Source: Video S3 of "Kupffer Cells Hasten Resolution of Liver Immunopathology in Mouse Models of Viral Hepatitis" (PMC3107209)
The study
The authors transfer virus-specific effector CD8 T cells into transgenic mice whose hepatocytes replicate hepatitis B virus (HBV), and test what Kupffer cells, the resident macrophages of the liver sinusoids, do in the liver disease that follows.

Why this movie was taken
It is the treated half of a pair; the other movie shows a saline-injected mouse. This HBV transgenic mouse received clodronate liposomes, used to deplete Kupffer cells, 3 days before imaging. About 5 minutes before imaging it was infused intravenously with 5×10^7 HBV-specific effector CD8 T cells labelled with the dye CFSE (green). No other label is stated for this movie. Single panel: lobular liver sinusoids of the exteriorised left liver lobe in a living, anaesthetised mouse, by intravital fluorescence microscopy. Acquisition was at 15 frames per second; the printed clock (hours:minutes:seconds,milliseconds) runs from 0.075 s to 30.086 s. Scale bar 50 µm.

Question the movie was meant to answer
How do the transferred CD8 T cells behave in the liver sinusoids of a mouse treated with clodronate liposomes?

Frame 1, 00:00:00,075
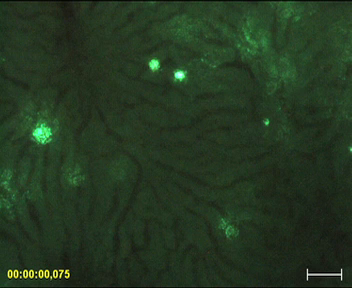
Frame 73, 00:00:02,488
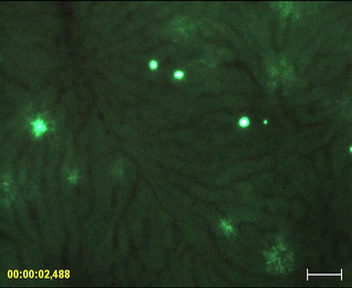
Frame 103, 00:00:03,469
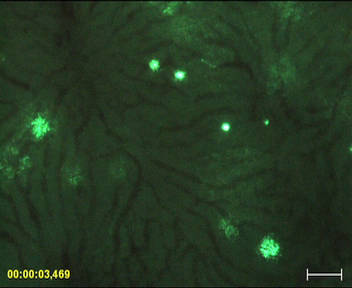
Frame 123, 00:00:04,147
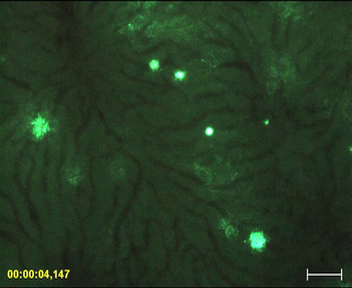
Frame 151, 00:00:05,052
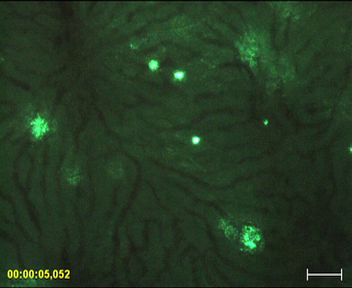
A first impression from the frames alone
One small region seems to feed T cells outward in several directions: a possible inlet facing the drain. Seen: the first cell (frames 26-52), the cells that pass the pair (from about frames 260 and 390) and the cell that passes the first cell (from about frame 416) all appear near the small body and travel toward the convergence. Per the earlier notes, one signal leaves the same region toward the top at about 4.5-5 s. Another goes to the right edge (frames 883-909). Several of these signals first appear broad and then tighten, while cells at the convergence spread and fade. Established: blood enters sinusoids from terminal portal venules and leaves through the central vein. Inference: this may be a portal inlet rising from depth, facing a descending outlet, with the two roughly 250-300 µm apart. The notes describe the sink and suggest other drainage on the right, but do not identify a common source. If correct, each held cell can be placed on a portal-to-central axis.

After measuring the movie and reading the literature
T cells enter one lobule from one side
In 30 seconds of one living mouse liver, six blurred T-cell signals came up from the same out-of-focus zone to one fork and left it left, up or right, several heading for a drain about 270 µm away, as ordinary flow from a portal inlet to a central vein would look.

What cannot be shown first. Portal identity needs dextran, a z-stack or zonal markers, none of which exist for this movie, and the timing test that I first reported was too favourable. Counting each signal once, 4 of 7 outlet events were preceded by a signal in the deep zone, against 1.23 expected (p = 0.051; 0.02 to 0.12 at other lags).

The first reader suggested that one region at the right feeds T cells outward and faces the drain at the left. The divergence is there; the point source is not. Six signals could be followed back to faint, broad onsets around (277,172), some 70 µm below the small body on the screen. They brighten and tighten as they move up to a fork near (272,120). The back-tracking was hand-seeded, so I added an unseeded test: of eight events at the fork, four arrive cleanly from below. A fifth, G, first looked like an arrival from the right, but that was a separate faint cloud; G then rose from below. The other three are contaminated, ambiguous or cut off, and none came from above.

From the fork the six entries take eight exits: left, up-left, up and right. Two of the six divide there. The fork is not the only exit. Clouds at f79-111 and f393-405 leave the deep zone on either side without reaching it. So the pattern is a feeder that branches along its length, not one opening.

Of six left-going signals, four end at the left convergence, about 270 µm away, one arrests, and one is cut by the end of the movie. Signals such as C and E are broad at entry, narrow midway and broad again at the sink, which fits vessels rising toward and falling from focus, though depth was not measured. In the saline movie 37 of 41 tracks end nearer a convergence, but no comparable inlet is seen; the third movie cannot test it.

The likeliest account is a portal venule branch feeding sinusoids that empty into a central venule. An arterial feed or a through-vessel with side branches would look similar.

The source paper plots sticking fraction for this experiment and, in what I read, does not map flow. One-way flow from portal vessels to a central vein is stated in PMC10902380. Nothing general is new. What remains is practical: cells arrested in this one field can be placed roughly along an inlet-to-drain axis.

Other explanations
1. Through-vessel: cells pass the region inside one vessel. Partly true; they come along a feeder and some bypass the fork, so the first reader's refutation test is partly met. Against it as the whole story: left, up and right exits and two dividing signals. 7%.
2. Arterial or arteriolar feed, or a larger portal branch: flow looks the same; not separable here. Purely arterial about 8%.
3. Hand-seed or tracker artefact: automatic tracks of only 2 of the 6 (D, H) start in the deep zone, at (273,165-167); B, C, E and G tracks start at or beyond the fork because their onsets are faint. For it: peaks 4-8 on noise 1. Against: unseeded kymograph and ring test show the arrivals. About 4%.
4. Focus or tissue motion: drift ≤0.4 px; stationary cells stay sharp; the apparent refocus near f73 precedes all six entries. Under 2%.
5. Coincidence of unrelated deep cells: common onset zone against it; borderline timing p = 0.051 leaves room. About 6%.

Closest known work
Nearest opened: PMC10902380 states that blood flows unidirectionally into the lobule from portal vein and hepatic artery and drains into one central vein, and images periportal and pericentral regions in living mouse liver. Same: the flow layout. Differs: hepatocyte mitochondria, no tracking of entering cells. Left as new: only that this field of this movie shows it.
PMC7527534 (opened): sinusoidal flow is routinely monitored with labelled dextran; the test this finding lacks.
PMC3107209 (source, opened): same movie, no flow analysis.
PMC5958313, PMC1550823 (abstracts only): intravital leukocyte behaviour in liver; different questions.

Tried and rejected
Went against the reading: (a) merged timing test p = 0.051, replacing p = 0.018; (b) bypassing clouds at f79-111 and f393-405; (c) the unseeded ring test is clean in only 4 of 8 events; (d) only 2 of 6 automatic tracks start in the deep zone; (e) image-velocimetry source score only 0.32 at best, at (270,75), above the fork, with best sinks at lower left rather than the convergence; stationary bright cells contaminate it; (f) direction index positive in all entry windows (0.11-0.56) but also 0.24 for unrelated f740-830, and -0.03 for f1-75, so not specific; (g) part of B's and G's column fits unreliable.
Also dropped: seeded track F merged with D; the up-right haze f361-373 is suggestive only; the f1 upward signal has no visible origin. Eight literature searches.

